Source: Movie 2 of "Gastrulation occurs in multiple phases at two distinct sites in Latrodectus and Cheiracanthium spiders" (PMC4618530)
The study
The authors film living embryos of three spider species, trace single cells by hand, inject the dye CM-DiI and cut sections to study how cells move from the surface into the deep layer.

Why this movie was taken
To follow individual cells in an uninjected Latrodectus mactans (black widow) embryo, seen from outside in mineral oil, which clears the chorion. There is no fluorescent marker. Outlines were added by the authors by assigned cell class: red and pink, prospective cumulus (dorsal organizer); yellow, other prospective deep-layer cells; blue shades, examples of superficial-layer cells. Dots mark cells that become visible during the movie. Single panel; frames every 3–5 min, about 21 h in all if this is Movie 2; no clock or scale bar; eggs are 0.7–1.0 mm across.

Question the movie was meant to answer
Which traced cells leave the surface, where and when, and which remain visible?

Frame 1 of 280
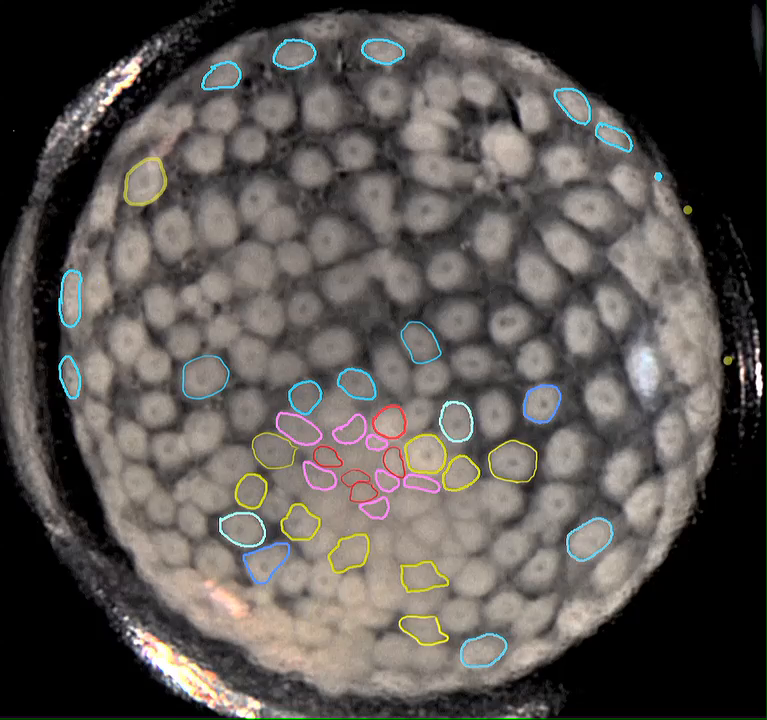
The widow spider embryo, more likely the brown widow *Latrodectus geometricus* than *L. mactans*, begins as a yolky sphere covered by a sheet of cells, with one region condensing into a germ disc, the patch that builds most of the body. In the related spider *Parasteatoda*, cells ingress near the future disc centre, and the cumulus then travels under the surface toward the disc rim (PMC5574703), where its BMP signalling helps set the dorsal side. Other internalized cells contribute to mesoderm and endoderm. Tracing cells by hand tests which ones leave the surface, where and when.

The embryo now appears to be at late blastoderm or early germ-disc stage. Across much of the visible face, cells are large and spaced apart, each a pale cytoplasmic mass, many with a small dark centre that is probably the nucleus, separated by darker zones that are probably thin cytoplasm over yolk. Around the prospective cumulus cells, the sheet is paler and more crowded, and several traced cells have small outlines, so condensation has probably started there. Other prospective deep-layer cells mostly surround this group, but one lies far away near the embryo's edge. The outlines record assigned fates; one still frame cannot show whether any cell is already sinking.

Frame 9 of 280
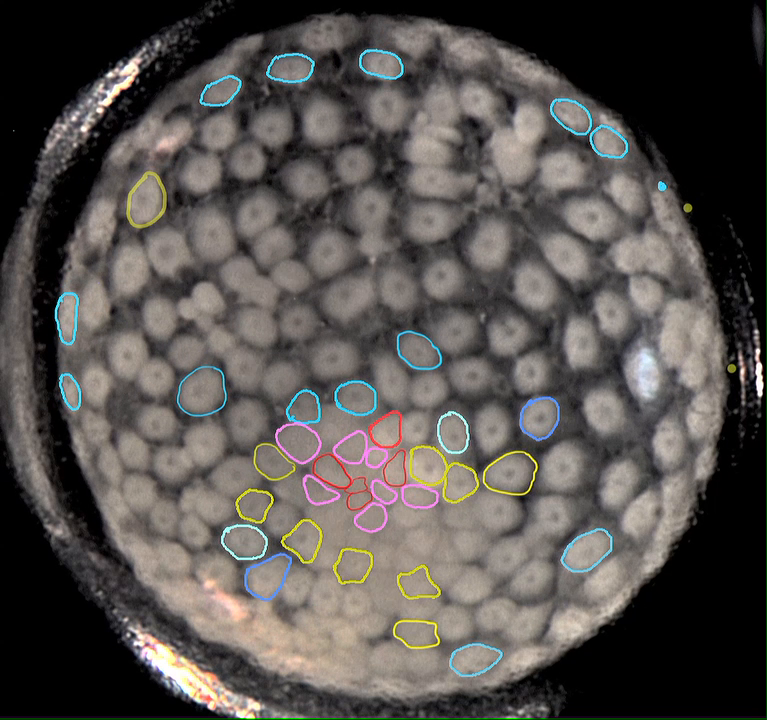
The sheet is rearranging, but no traced cell has left the surface in this interval, roughly 25 to 40 minutes. All twelve prospective cumulus cells remain visible and in contact or nearly so. Their exposed surfaces change unequally: one small cell in the middle of the group shrinks, while some flanking cumulus cells widen. The shrinking may be early apical constriction, though one narrowing outline is weak evidence, and the widening neighbours mean that small size alone does not mark a cell as sinking.

Almost all traced cells shift the same way, with cells far from the disc moving toward it and new cells appearing at the far rim. Because cells beyond the disc move similarly, a slow roll of the embryo probably explains much of this, and convergence is not yet separable from it. Among the large outer cells, a two-lobed mass resolves into two rounded cells, possibly the end of a division or just neighbours separating.

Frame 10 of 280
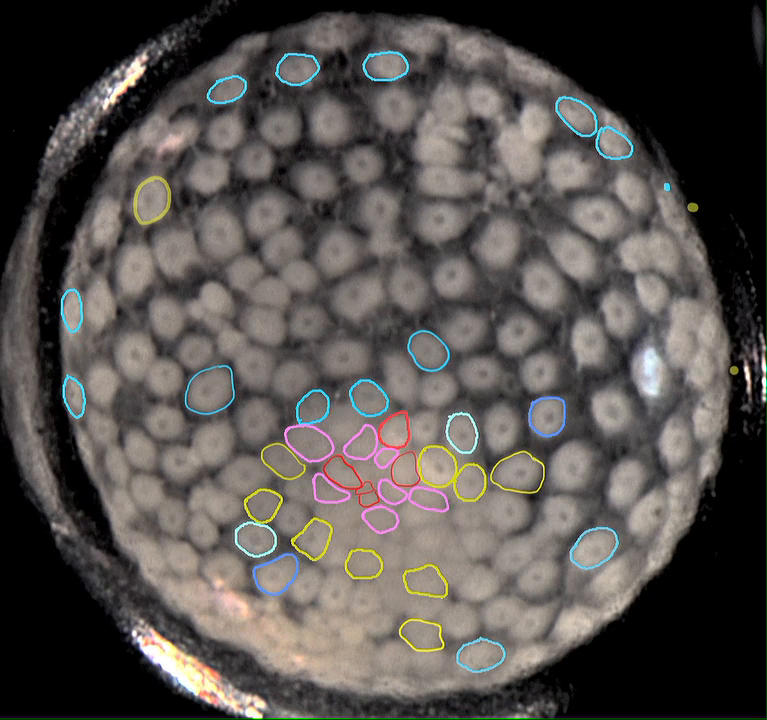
No traced cell leaves the surface in this single step of a few minutes, and all twelve prospective cumulus cells stay clustered. Near the middle of the group, the smallest cell still exposes only a sliver of surface, and the cumulus cell touching it also looks slightly smaller. These differences are about the size of hand-tracing error, so they fit continued apical constriction but do not establish it. On the side facing the other prospective deep-layer cells, a narrow cumulus cell now looks broader, so the group is not contracting uniformly.

The whole sheet shifts abruptly the same way, and the eggshell jumps with it, so about half of this shift is a jolt of the egg or camera. The rest is largest in the middle of the visible face and smallest near the rim, while neighbours largely keep their spacing, which fits a small sudden roll of the embryo inside its shell. It is not tissue movement, and any active convergence toward the disc is too slow to detect at this time scale.

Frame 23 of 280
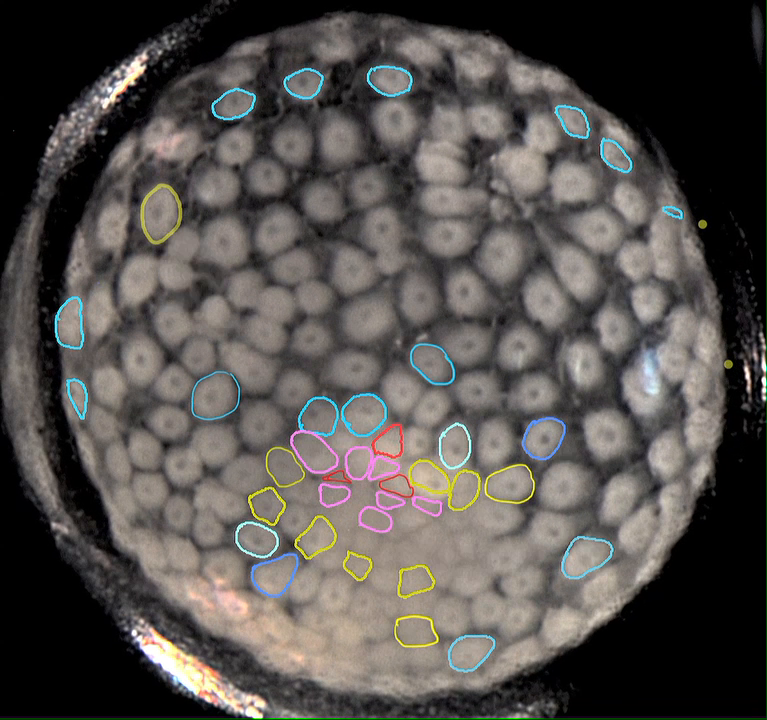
Internalization is now visible: in roughly 40 to 65 minutes, the two smallest prospective cumulus cells leave the surface, reducing the visible group from twelve to ten. They were touching near the middle of the group. They go one after the other, the second narrowing to a sliver before its outline ends, and a third cell beside them has collapsed to a thin triangle. Progressive shrinkage fits apical constriction followed by ingression of single cells, and supports the earlier suspicion about the smallest cell, although a surface view cannot show where they go underneath. Exit is staggered: one small cumulus cell has widened, and the two superficial cells bordering the group now expose more surface.

The earlier emphasis on rolling needs correcting: cells on the large-celled side advance toward the cumulus group, while those on the opposite side barely move and flanking cells draw inward. Surrounding cells are therefore probably converging on the site, perhaps filling space left by departing cells, with some roll still possible.

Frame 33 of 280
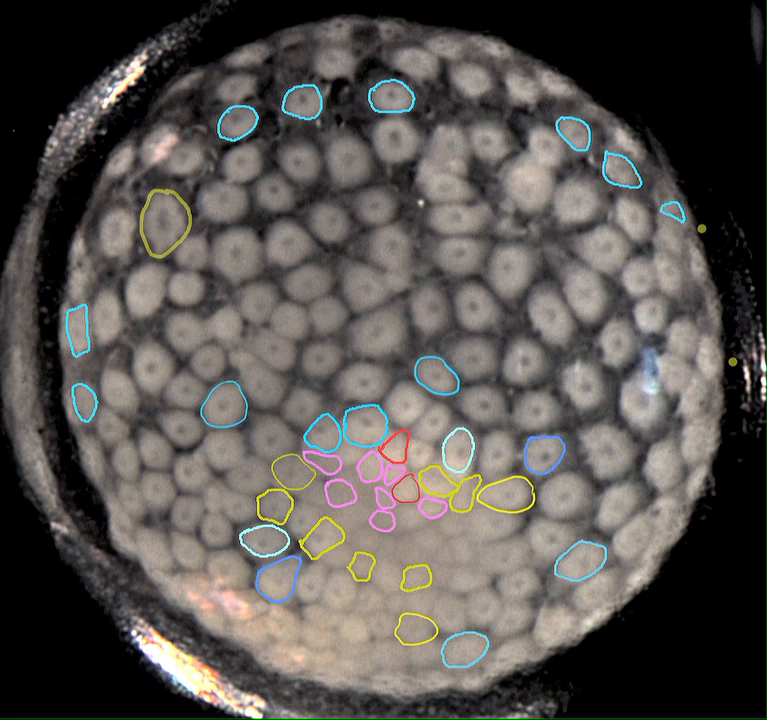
A third prospective cumulus cell ingresses: over roughly 30 to 50 minutes the visible group falls from ten to nine. The cell already reduced to a thin triangle is the one lost, as its narrowing predicted, but it lingers: it shrinks to a dot by about frame 28, stays a dot for several frames, and is gone only at the very end of the interval.

The large cumulus cell beside it changes over those same last frames. It stays broad until about frame 28, narrows while the dot is still present, and by frame 33 its exposed surface has collapsed to a flattened sliver. That fits a late, fast constriction, although pressure from the advancing superficial cells could also squeeze it. Other cumulus cells narrow slightly, but one next to the vacated spot widens a little, so departure remains cell by cell.

All other traced deep-layer cells stay at the surface. Superficial cells on the large-celled side advance most, while cells on the flanks and opposite side edge inward, which strengthens convergence over simple rolling. Neighbours probably close over each gap, since no lasting hole opens.

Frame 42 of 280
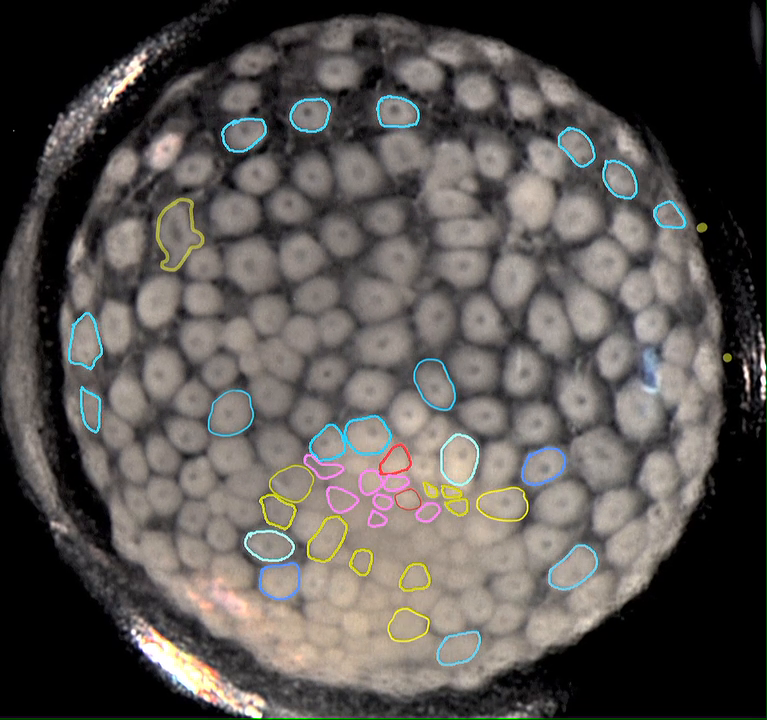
Cells outside the prospective cumulus are now losing surface, while internalization of the cumulus itself pauses. Over roughly 27 to 45 minutes none of the nine visible cumulus cells leaves. The flattened one also persists, so its abrupt collapse did not lead to immediate ingression.

The strongest change is in two other prospective deep-layer cells touching the cumulus group. The one nearer the superficial cells narrows and at frame 40 is drawn out sideways; at 41 two small outlines lie along that line while its partner remains, so it has most likely divided, leaving three. Their combined surface shrinks sharply, which fits apical constriction before ingression, with division contributing only to the smaller individual outlines.

Far from the disc, the isolated deep-layer cell narrows and becomes lobed on its disc-facing side late in the interval. It may be elongating before a division, or it may be becoming motile, starting to sink, or overlapped by neighbours.

Superficial cells on the large-celled side advance furthest, and the leading one beside the shrinking pair exposes more surface, probably helping cover the space being given up.

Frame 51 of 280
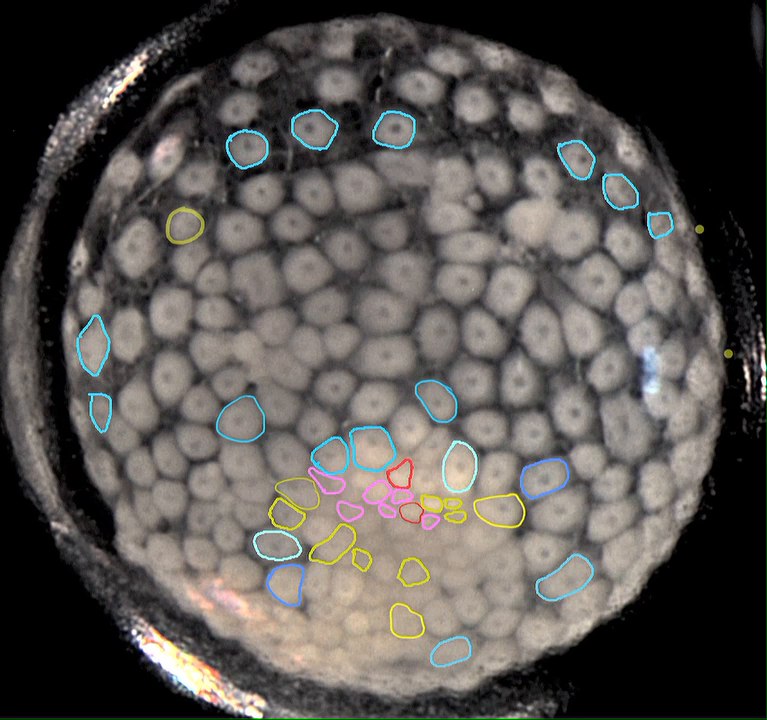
Ingression of the prospective cumulus resumes after its pause: over roughly 27 to 45 minutes the visible group falls from nine to eight cells. The cell lost is a small one on the side facing the condensed disc, still traced at frame 48 and gone at 49. Several others, especially at the flanks, expose less surface, while the cell that flattened earlier persists. Apical size therefore predicts fate only loosely, and some cells probably stay constricted for a long time before sinking.

None of the other deep-layer cells leaves. Of the three small ones beside the cumulus, the innermost widens while the other two narrow, so neither constriction nor exit is synchronized.

The isolated far cell most likely divides rather than sinks. Its long lobed outline at frame 44 becomes a small round one at 45, and an untraced rounded cell now sits where the lobe was. The traced half stays round, so its smaller surface is not a sign of constriction.

Cumulus and bordering superficial cells advance together toward nearly stationary deep-layer cells on the disc side, closing the gap between them.

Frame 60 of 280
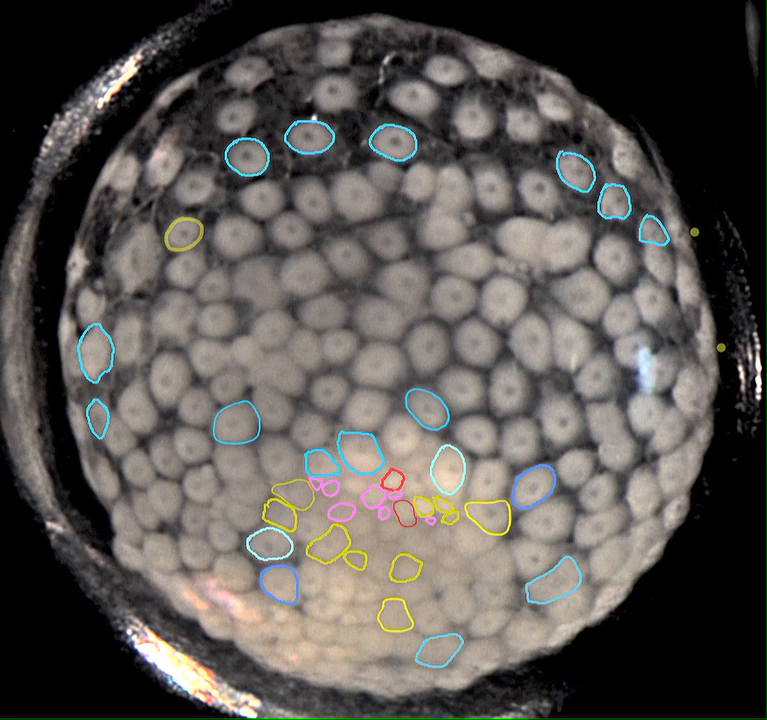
No traced cell leaves the surface over this interval, roughly 27 to 45 minutes, so ingression pauses again. Instead, the prospective cumulus gains an outline, from eight to nine: at the flank touching the leading superficial cells, one flattened cell is replaced early on by two small ones, most likely daughters of a division. Outline number therefore no longer equals the number of original cells. The two daughters together expose less surface than their parent, so constriction or overlap by neighbours probably adds to the effect of dividing.

The cumulus cell beside the three small deep-layer cells shrinks to a dot, making it a candidate to leave next, although earlier flattened cells lingered. One of its cumulus neighbours lengthens, so constriction remains a cell-by-cell affair.

Part of the sheet's sideways shift is a single jolt that carries the eggshell along, so it is not tissue movement. Beyond it, convergence continues: large outer cells advance toward the disc, one flank draws inward, and deep-layer cells on the opposite side edge slightly toward them. The isolated far deep-layer cell barely changes, again giving no sign that it is sinking.

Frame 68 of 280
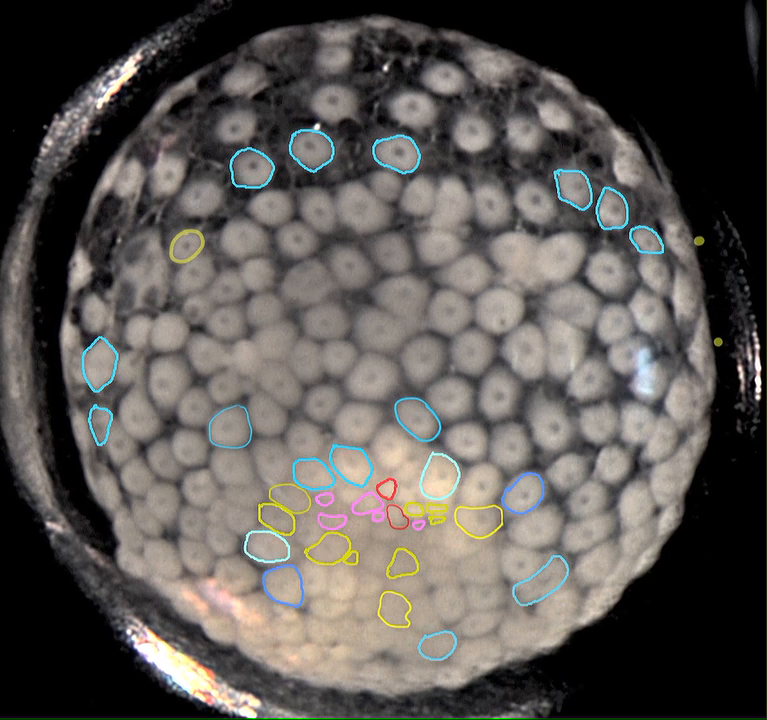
Ingression of the prospective cumulus resumes: over roughly 24 to 40 minutes the visible outlines fall from nine to seven. Both losses come in the first half. A small cell in the middle of the group goes first, by frame 63, and the smaller of the two presumed daughters at the flank follows by 64. The surviving daughter does not enlarge, so real loss fits better than two outlines being merged, and sisters probably leave independently.

The cell reduced to a dot, which I had picked to leave next, instead stays and widens slightly, so constriction probably does not commit a cell to immediate exit.

All three small deep-layer cells beside the cumulus now flatten, the two outer ones to slivers, and another small deep-layer cell on the disc side also shrinks. None has left, but probable constriction is spreading beyond the cumulus.

Leading superficial cells press toward the vacated flank, while cells on the disc side and the opposite flank edge inward. This opposing motion supports active convergence over rolling alone.

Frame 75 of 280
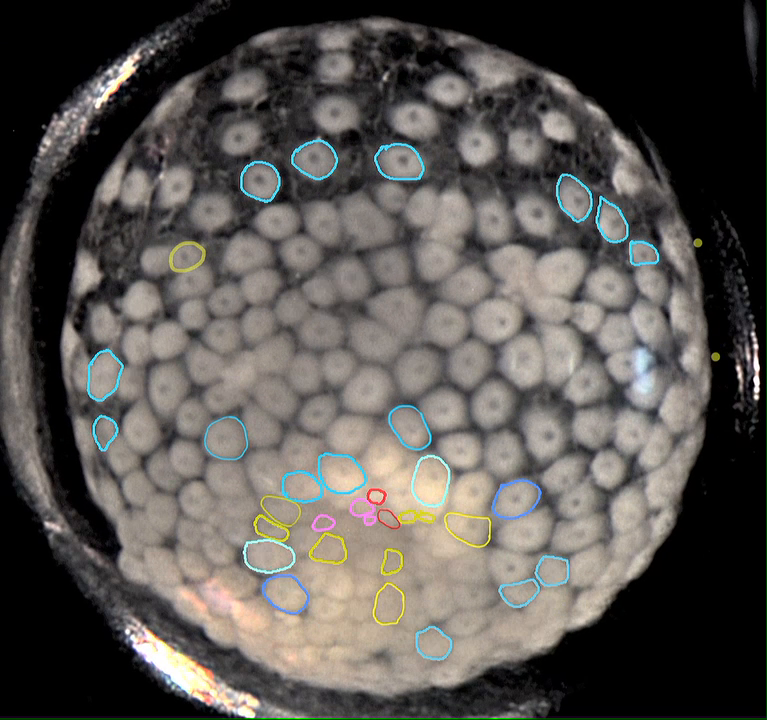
Internalization now extends beyond the cumulus: over roughly 21 to 35 minutes, prospective cumulus outlines fall from seven to five, and other deep-layer cells leave for the first time in these notes. The dot-like cumulus cell goes first, so my frame 60 prediction was right about the cell but too early. A small deep-layer cell on the disc side disappears next, then one of the two slivers beside the cumulus, and finally a flank cumulus cell near the leading superficial cells. The sliver's two neighbours widen briefly as it goes, then shrink again by the next frame, so they may stretch over its spot for a moment; no lasting enlargement suggests merging. All four were already small, which fits apical constriction before ingression, although constriction sets the exit time only loosely.

A superficial cell on the flank pinches into a dumbbell and divides, and an untraced disc cell does the same. The traced daughters together keep about their parent's surface. Division alone therefore need not reduce exposed area, which supports additional constriction or overlap in the shrinking cells.

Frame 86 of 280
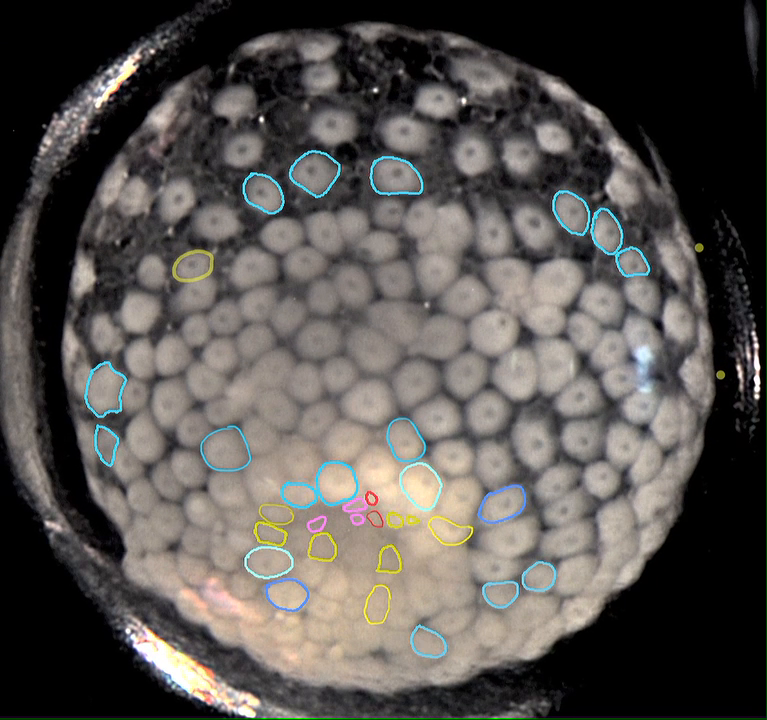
Ingression pauses again for roughly 33 to 55 minutes: all five prospective cumulus outlines and all nine other deep-layer outlines persist. Constriction probably continues without exit, since the two cumulus cells nearest the small deep-layer pair gradually lose surface. Of that pair, the inner cell rounds up while the outer one shrinks further, so constriction remains uneven.

A flank deep-layer cell, bordered by the leading superficial cells, flattens mainly in the first half and then holds. It may be starting to constrict, but those neighbours could equally be squeezing or overlapping it.

Superficial cells on the large-celled side keep advancing while the cumulus and disc-side cells almost stand still, and cells on one flank draw inward while the other flank barely moves. The tissue therefore converges on the ingression site even when no traced cell leaves, so filling vacated space is unlikely to be its only cause. Two leading superficial cells also expose less surface, probably from crowding, so shrinkage alone does not identify an ingressing cell.

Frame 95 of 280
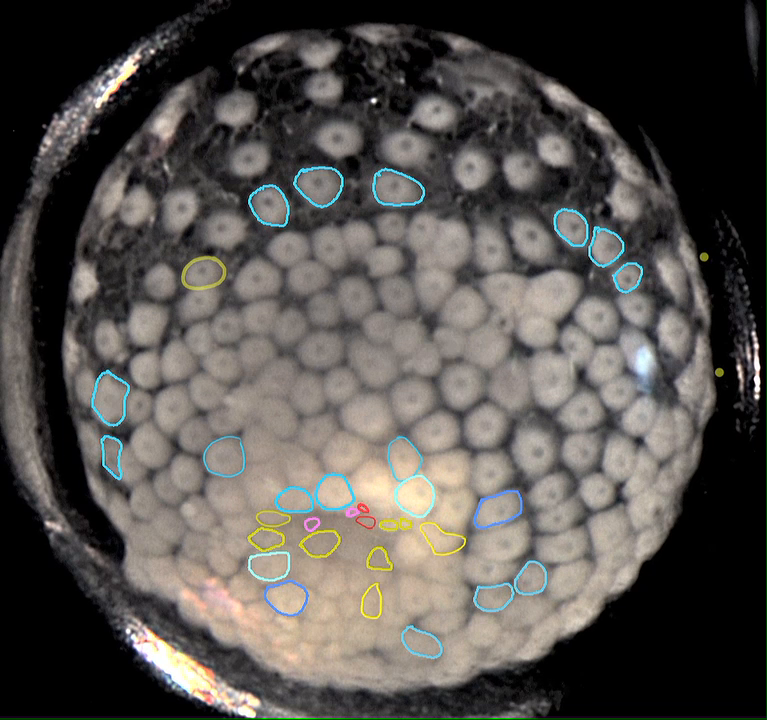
Ingression of the prospective cumulus resumes after the pause: over roughly 27 to 45 minutes its visible outlines fall from five to four. One of the two small central cells disappears around the middle of the interval, by frame 92. The survivor beside it ends small, which fits a real loss better than merged outlines, and the cell nearest the leading superficial cells narrows too. Both are probably constricting.

All nine other deep-layer outlines persist, but they behave differently. The small pair beside the cumulus stays tiny, a flank cell flattens further, and the cell on the disc side of the group broadens steadily. That cell may be stretched or relaxing as neighbours sink, so prospective deep-layer cells do not all constrict together.

Superficial cells on the large-celled side again advance more than disc-side cells, continuing the convergence. Among untraced cells behind that front, a smooth, blurred patch resolves into several smaller rounded cells, probably through division, which would supply more cells to the advancing sheet.

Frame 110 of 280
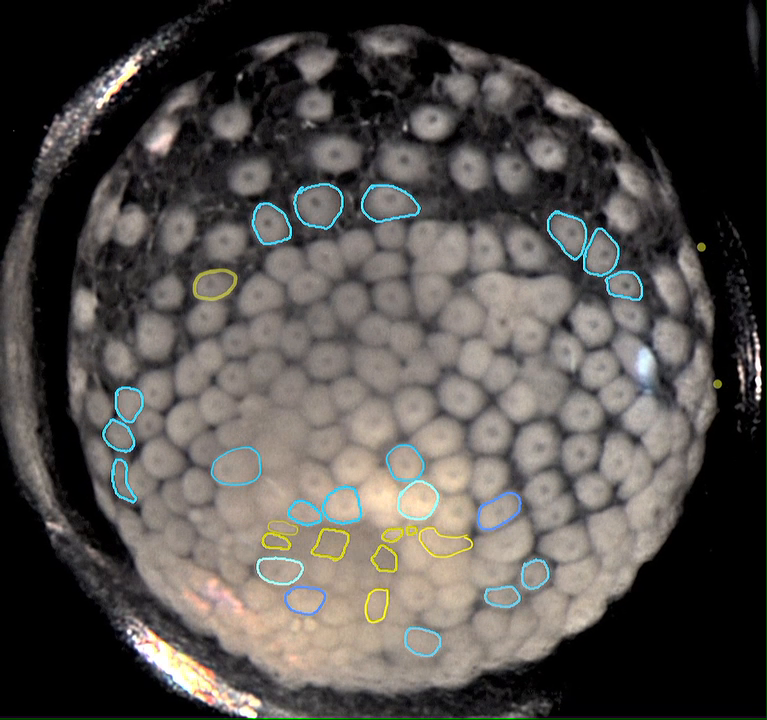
The prospective cumulus finishes leaving the surface: over roughly 45 to 75 minutes its four remaining outlines fall to none. Two disappear between frames 97 and 100, a dot-sized cell follows by 103, and the last, nearest the flank deep-layer cells, goes between 105 and 107. Each was already small, which fits constriction followed by staggered ingression. The cells are presumably now gathering underneath as the organizer, but the surface view cannot show it.

All nine other deep-layer outlines persist, so most of this class internalizes later than the cumulus. The broad one beside the last cumulus cell shrinks until about frame 103, then widens again around that cell's exit, perhaps stretching over the vacated spot. Shrinkage is therefore reversible. A flank deep-layer cell keeps narrowing and may leave soon.

Superficial cells still advance from the large-celled side, and one flank still draws inward. On that flank's outer edge, a traced superficial cell shortens and then divides between frames 107 and 110, both daughters staying at the surface.

